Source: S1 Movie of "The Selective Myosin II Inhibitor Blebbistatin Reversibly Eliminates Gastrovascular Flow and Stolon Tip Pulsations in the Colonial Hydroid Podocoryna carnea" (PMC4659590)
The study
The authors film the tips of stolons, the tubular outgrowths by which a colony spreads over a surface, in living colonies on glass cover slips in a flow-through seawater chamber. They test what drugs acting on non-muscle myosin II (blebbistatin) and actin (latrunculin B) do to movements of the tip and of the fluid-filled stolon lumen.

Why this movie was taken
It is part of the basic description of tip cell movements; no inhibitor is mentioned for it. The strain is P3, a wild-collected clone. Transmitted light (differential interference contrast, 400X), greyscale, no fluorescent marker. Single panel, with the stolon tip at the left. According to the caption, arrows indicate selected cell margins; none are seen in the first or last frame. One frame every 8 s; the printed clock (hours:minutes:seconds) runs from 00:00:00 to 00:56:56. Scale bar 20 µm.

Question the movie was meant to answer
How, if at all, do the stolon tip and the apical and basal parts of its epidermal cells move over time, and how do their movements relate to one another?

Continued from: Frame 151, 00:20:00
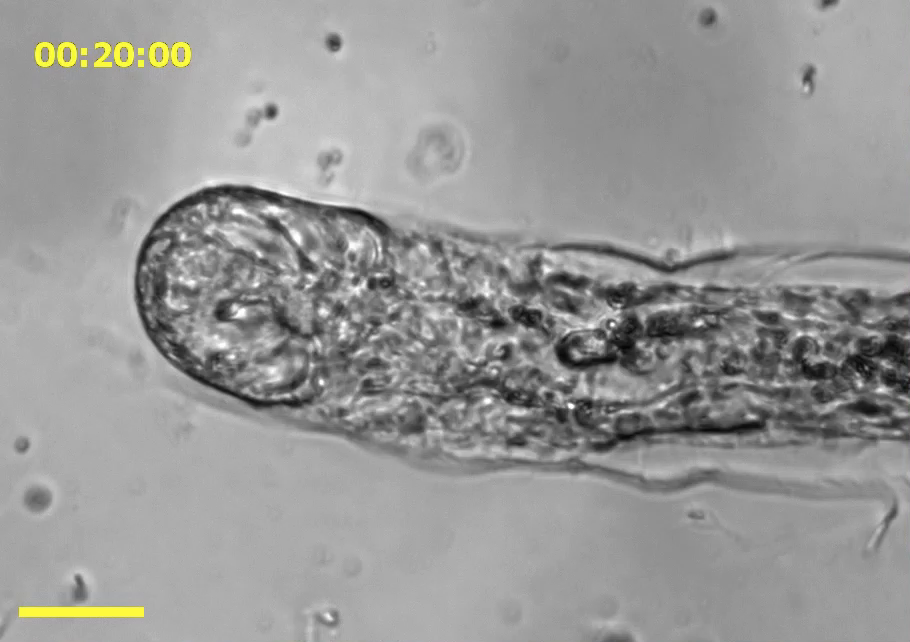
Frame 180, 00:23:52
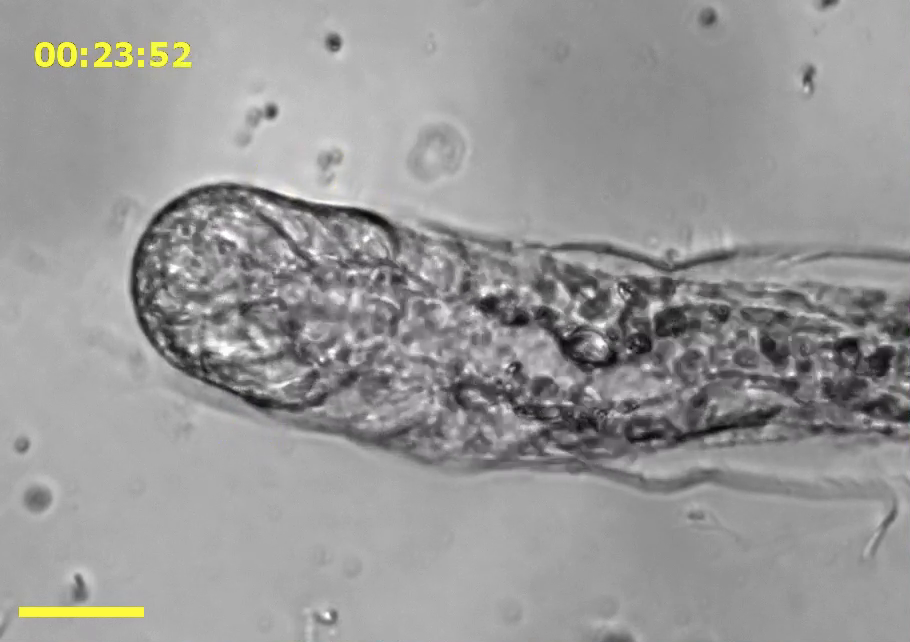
The stolon has gone through a fifth filling and is starting to drain again, which keeps the lumen pulse at roughly five minutes. The lumen stays collapsed until 00:21:20, and meanwhile the ring-like cell creeps about 4 µm further tipward. Filling then comes in two steps. Between 00:21:20 and 00:21:28 the walls part suddenly by a micron or two around separate rounded bodies, probably as a pulse of fluid arrives. The main opening just behind the dome follows after about 00:22:24, and by 00:23:12 the cavity is wide, with the epidermis against the perisarc. The ring-like cell moves about 4 µm outward and a similar distance away from the tip, becoming rounder, as expected if the wall shortens as it widens. By 00:23:52 it is moving inward and the far part narrows, while a pale pocket remains nearer the dome.

Between 00:21:20 and 00:22:32 the arrowed margins keep their outer ends nearly fixed. On the opposite flank, the rear margin changes from its curled shoulder to a backward slant, so the basal ends probably swing back over anchored apical ends. Meanwhile part of the apex pulls back about half a micron, reaching its rearmost point near 00:22:24, then re-extends as the cavity widens. It ends only about half a micron ahead of 00:20:00. A shoulder is returning on one flank as drainage begins, though focus varies.

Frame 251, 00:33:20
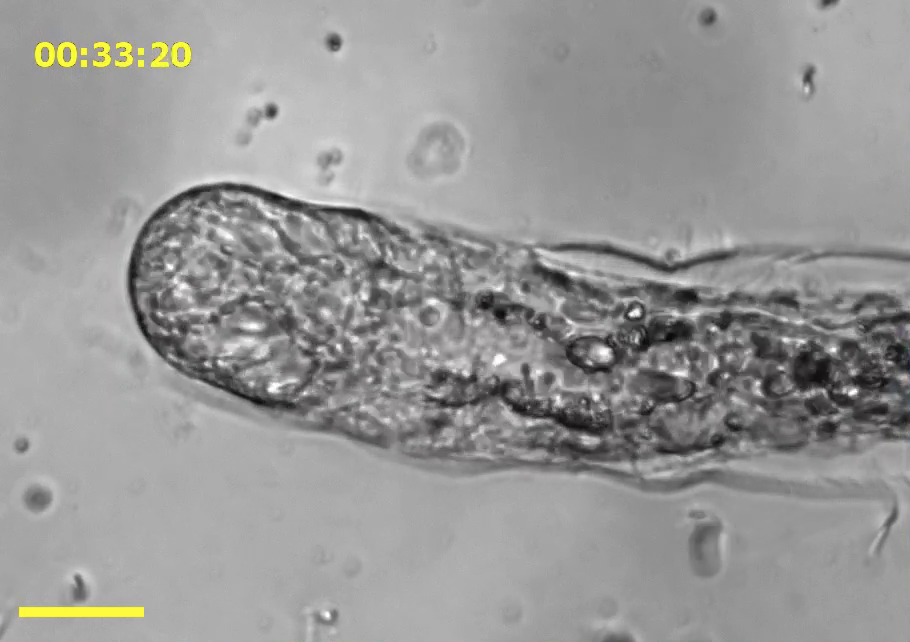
The stolon runs through two more fill-and-empty cycles, and the apex makes its first large pull-back. Between 00:26:16 and 00:26:40 the collapsed lumen opens abruptly and then reaches its greatest width so far, pressing the epidermis against the perisarc. The ring-like cell is pushed about 12 µm away from the tip by 00:27:36, and a dense cluster of dark bodies moves in behind the fluid. From 00:28:48 the lumen closes, staying packed with tissue until about 00:31:36; a pale cavity reopens by 00:32:48. The ring-like cell moves roughly 7 µm tipward and elongates by 00:31:04, then slips back 2–3 µm and rounds, ending almost where it was at 00:23:52. The wall is probably stretching lengthwise as it narrows.

In the dome, a curled shoulder is already present by 00:28:16 while the lumen behind it is still wide open. My earlier view that drainage leads the reshaping is therefore too general: tip cells may contract before local emptying. Margins steepen through 00:31:04, then slant backward again by 00:32:48, so basal ends probably swing back.

From 00:31:28 the apex pulls back a little over 1 µm, reaching its rearmost point at about 00:32:24 with a flattened, scalloped outline, and it recovers within a minute. The retraction starts while the lumen is still closed and ends as the cavity opens, so the tip cells are probably shortening rather than yielding to lost pressure. The net gain over the interval is only about half a micron.

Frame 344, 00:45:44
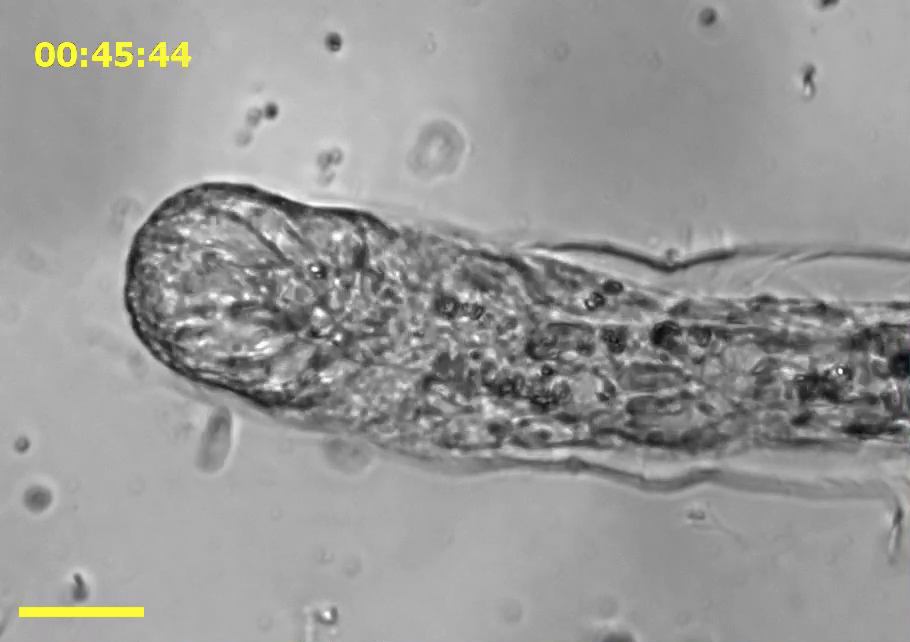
The stolon passes through two more cycles, with its lumen widest near 00:37:30 and 00:42:10 and packed with tissue between them and after about 00:44:00. The gastrodermis now shows net progress. Compared with 00:33:20, the ring-like cell and neighbouring dark cells at 00:42:24 sit about 4–5 µm nearer the tip although the lumen is open both times. As the lumen closes, the ring-like cell lengthens and moves about 6 µm tipward by 00:44:32. The dark row on one wall then slips back about 4 µm by 00:45:44, probably early refilling, although no wide cavity has reopened behind the dome.

The apex goes forward in steps. It pulls back about 1 µm between 00:36:00 and 00:37:04, and about half a micron by 00:41:30, each time re-extending within about a minute as the cavity behind it opens. From 00:45:12 it is slipping back again, and its outline turns scalloped. Despite these reversals it ends about 1 µm ahead of 00:33:20, far less than the inner tissue has moved.

The dome's margins slant backward while the lumen is open at 00:42:24 and steepen toward a shoulder as it closes, by 00:43:28. By 00:45:44 the long margins fan backward, so the basal ends have probably swung back before the lumen visibly opens, in step with the start of retraction.

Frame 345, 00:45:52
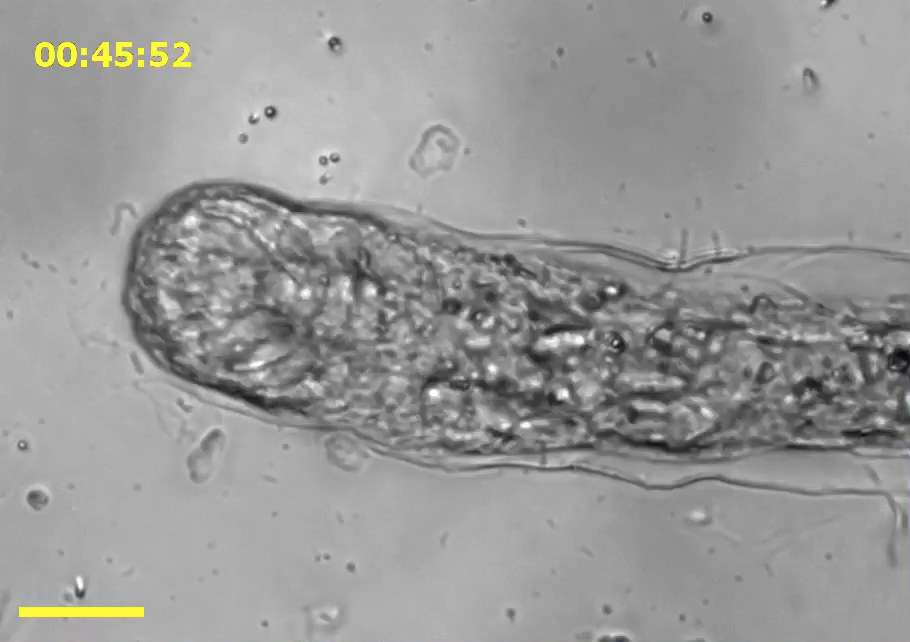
The stolon itself hardly changes over these 8 s: the lumen stays collapsed, and no cavity has opened to confirm the refilling I suspected. The microscope was refocused, so the dark, likely gastrodermal cells suddenly show bright centres without having changed. The most recognisable of them, including the large dark cell farther back, stay within about half a micron of their places, and the epidermis remains clear of the perisarc on both flanks. The apex outline comes from a different slice, so its slight retraction cannot be followed across this step.

The sharper perisarc can now be followed forward as a thin, continuous line close against the tissue just behind the dome. That fits a sheath secreted at the tip, which the epidermis leaves farther back when the stolon narrows.

In the dome, a backward-slanting margin persists on one flank, but the long fan seen at 00:45:44 breaks up. With the slice changed, this says little about whether the basal ends have moved.

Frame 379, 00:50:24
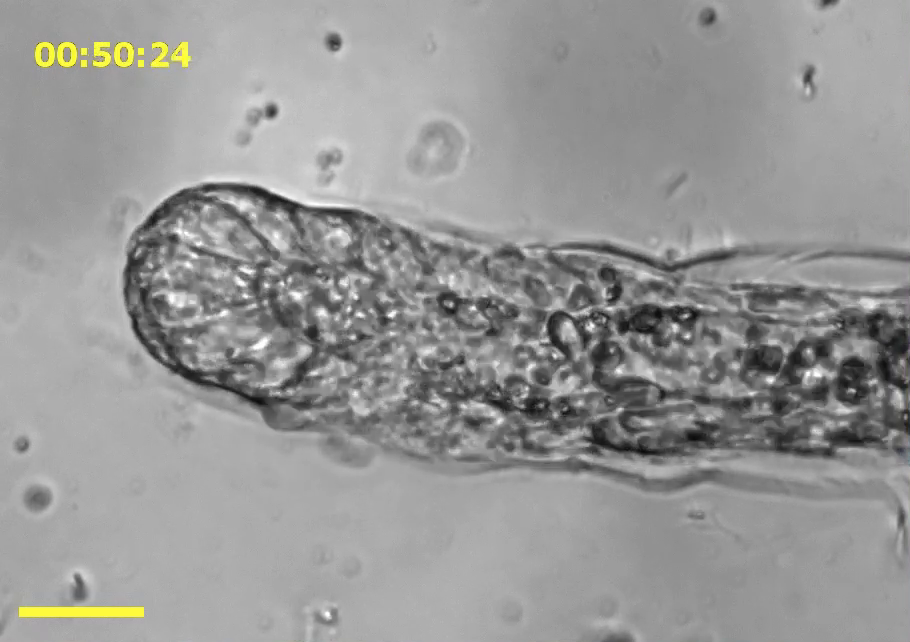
The stolon completes a fill-and-empty cycle confined mostly to the part just behind the dome, and then a sudden pulse of fluid widens it farther back. The apex finishes pulling back by about 00:46:12, 0.3–0.4 µm behind 00:45:44, then recovers by 00:46:40 as a pale pocket opens behind the dome while the farther part is narrow. The pocket shrinks and is packed with tissue by 00:48:56, and the ring-like cell lengthens and moves about 4 µm tipward. The apex meanwhile edges forward, reaching roughly 0.5–0.8 µm ahead of 00:45:44.

Between 00:49:28 and 00:49:44 the farther part widens abruptly: the epidermis on one flank moves about 4 µm outward to the perisarc, and large rounded bodies arrive in the lumen. The ring-like cell turns upright within these 16 s and shifts a few microns away from the tip. That again fits a wall that lengthens when narrow and shortens when filling.

The apex does not move with this pulse. Only afterward, from 00:49:52, does it slip back about 0.7 µm with a scalloped outline. A widening that leaves the apex still and is followed by retraction does not look like fluid simply pushing the tip out. Long margins now converge on a curved inner boundary, probably the basal ends of the tip epidermis, perhaps while those cells contract.

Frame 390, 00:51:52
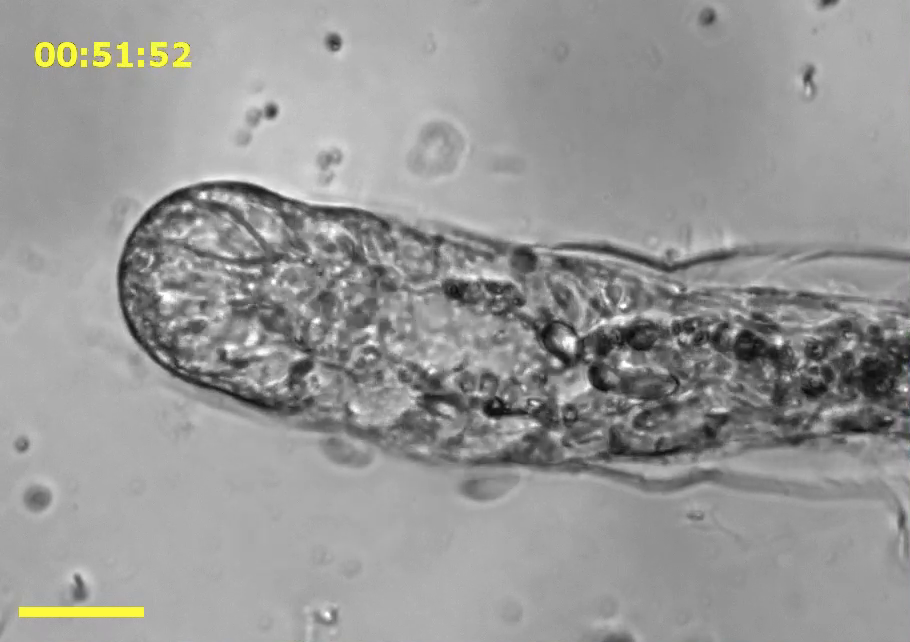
The stolon tip now edges forward while fluid collects behind it. The apex first finishes its small retraction near 00:50:45, then recovers it and ends roughly 0.6–1 µm ahead of 00:50:24. About half of this advance comes between 00:50:56 and 00:51:12, as a pale cavity opens and the scalloped outline becomes smooth, and slower advance continues to 00:51:36. Pressure may therefore help once the pocket just behind the dome fills, or the epidermal cells may relax; the earlier widening farther back did not have this effect.

The stolon fills unevenly. Near the dome, the upper dark, likely gastrodermal row moves about 2–3 µm outward, while farther back the walls converge and the epidermis draws from the perisarc by 00:51:52. The ring-like cell shifts about 1 µm inward, perhaps closing the pocket's rear. The back may already be emptying as the front stays full.

Inside the dome, the curved inner boundary disperses, consistent with basal ends swinging back, although the changing slice leaves this uncertain.

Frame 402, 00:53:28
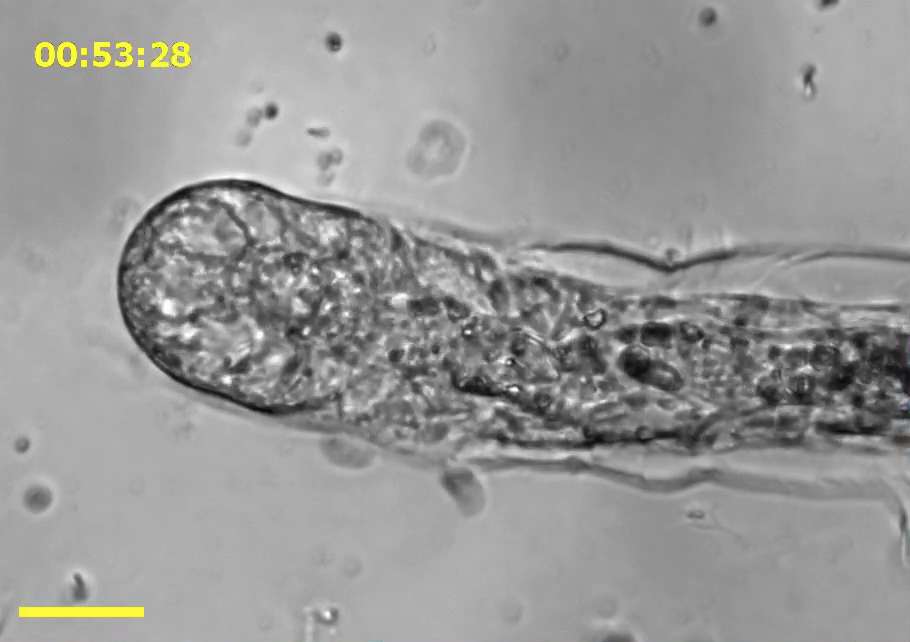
The stolon finishes emptying: the pocket behind the dome, still pale at 00:52:08, shrinks by 00:52:24 and is packed with granular tissue by 00:52:40. The part farther back had begun to narrow before this, so closure again runs from back to front. The epidermis then draws away from the perisarc on both flanks, progressively nearer the dome.

As the wall closes, the gastrodermis slides tipward. The ring-like cell moves about 4 µm forward, and the dark cells bordering the pocket move roughly 4–6 µm forward and 3 µm inward, mostly before 00:52:56, then slow. Again the wall probably lengthens as it narrows.

The apex keeps the ground gained in the last filling, so draining does not pull it back. Inside the dome, long backward-slanting margins become shorter and steeper while granular tissue moves up behind them. Basal ends have probably swung tipward over still apical ends, although a changing focal slice contributes. Tip-cell contraction or release from pressure could each explain this.

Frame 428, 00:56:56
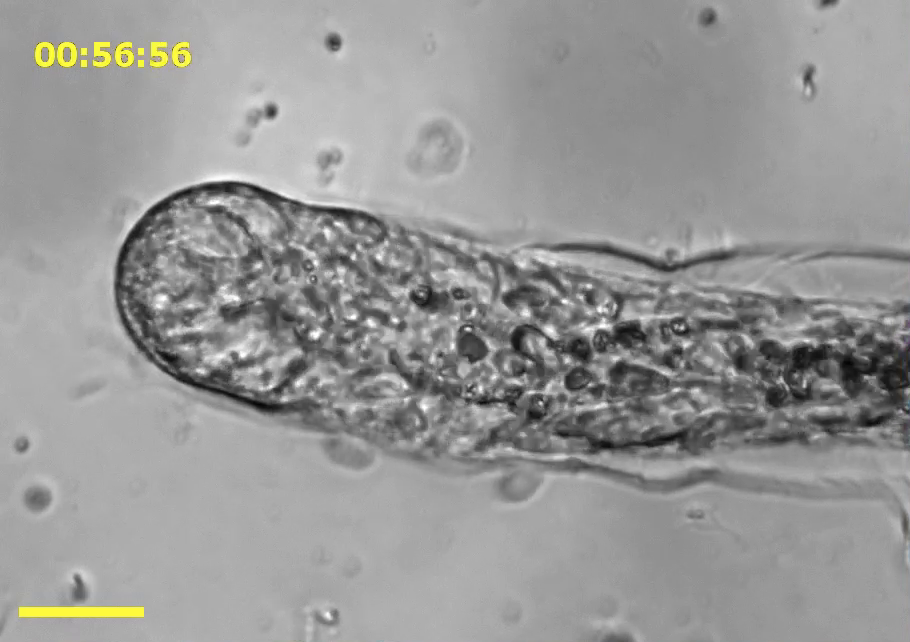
The stolon runs through one more short fill-and-empty cycle, and its apex repeats the retract-then-advance step seen near 00:50:24. It first gains about 0.3–0.4 µm by 00:54:16, before any cavity opens, so slow advance does not need a filled lumen. Dark, likely gastrodermal cells slip back about 3–5 µm, mostly by 00:54:40, and the stolon farther back widens by about 2 µm. The apex then pulls back about 1 µm by 00:55:12 with a scalloped outline, and smooths and advances as a pale pocket opens by 00:55:44. It ends roughly half a micron ahead of 00:53:28. The pocket is shrinking by 00:56:56, and the same cells move about 2–3 µm tipward again.

During retraction, long margins in the dome converge on a curved inner boundary, probably the epidermal basal ends; this breaks up later, though focus varies. Tip cells probably contract as filling starts, then relax or yield to pressure. The repeat makes my early view that filling does not move the apex too strong. Pressure and contraction cannot be separated without the inhibitors.

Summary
The stolon is a two-layered tube whose lumen fills from the colony and drains back about every 4–5 min (mean 4.7) throughout the movie. During filling, likely gastrodermal cells move outward and slip away from the tip, and the epidermis spreads toward the perisarc. Some fillings take about a minute (00:17:28–00:18:24); others begin with a jump within 8–24 s (00:02:24, 00:12:16, 00:21:20, 00:26:16, 00:49:28). During emptying, the wall closes toward the tip, lengthens and slides tipward (00:12:16, 00:20:00, 00:53:28). Loose bodies travel in and out with the fluid. From about 00:40 the part farther back usually widens less, while a pocket behind the dome still fills.

The apex advances a little over 4 µm overall, roughly a third of it after 00:45:44. It goes forward in steps, interrupted by pull-backs that grow from about 0.3 µm early to about 1 µm later. Inside the dome, epidermal margins alternate between a backward slant and a steeper, curled form.

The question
The movie answers partly. It clearly shows that the tip retracts and re-extends repeatedly with net gain. Apical ends hardly slide along the perisarc, while basal ends probably swing several microns: tipward as the lumen empties (00:11:04–00:12:16, 00:14:56–00:16:24, 00:19:28–00:20:00, 00:52:24–00:53:28) and backward as it fills (00:21:20–00:22:32, with arrowed margins). Ends of the same cell therefore probably move separately, in step with the tip and lumen. In late cycles, retraction accompanies margins converging on a curved inner boundary, before the dome smooths and advances. Changing focal slices prevent tracking single cells through a cycle. This movie alone cannot identify the force. In a companion movie of an isolated stolon tip, without the colony, the dome still pulls back several microns about every 4 min, so colony flow is not required for retraction.

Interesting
1. The apex reaches its rearmost point as the lumen just behind the dome reopens, near 00:03:28, 00:08:16, 00:22:24, 00:32:24, 00:37:00, 00:41:30, 00:46:12, 00:50:45 and 00:55:10. Tip cells may contract on a clock shared with the lumen. I am sure of the repeat, less of cause and order; refocusing falls near some pull-backs (00:37:00, 00:46:12, 00:55:10) but not the others. Tracking tip and lumen in stolons cut from the colony, with actomyosin slowed, would test it.

2. The abrupt widening at 00:49:28–00:49:44 leaves the apex still; the tip pulls back afterward and advances only when the pocket behind the dome opens. Fluid arriving from the colony, probably from a polyp contraction since polyps drive stolon flow in this species [PMC3743812], may therefore not push the tip directly. I am fairly sure of the order here but it is one case. Filming the nearest polyps together with the tip would test it.

3. The dome's flanks stay fixed within about 1–2 µm while the tissue just behind narrows and widens by several microns inside its sheath. Expansion may be confined to soft new perisarc at the apex, with stiffer sheath behind. I am sure of the fixed flanks, but stiffness is a guess. Pulse-label chitin and measure stiffness by indentation.

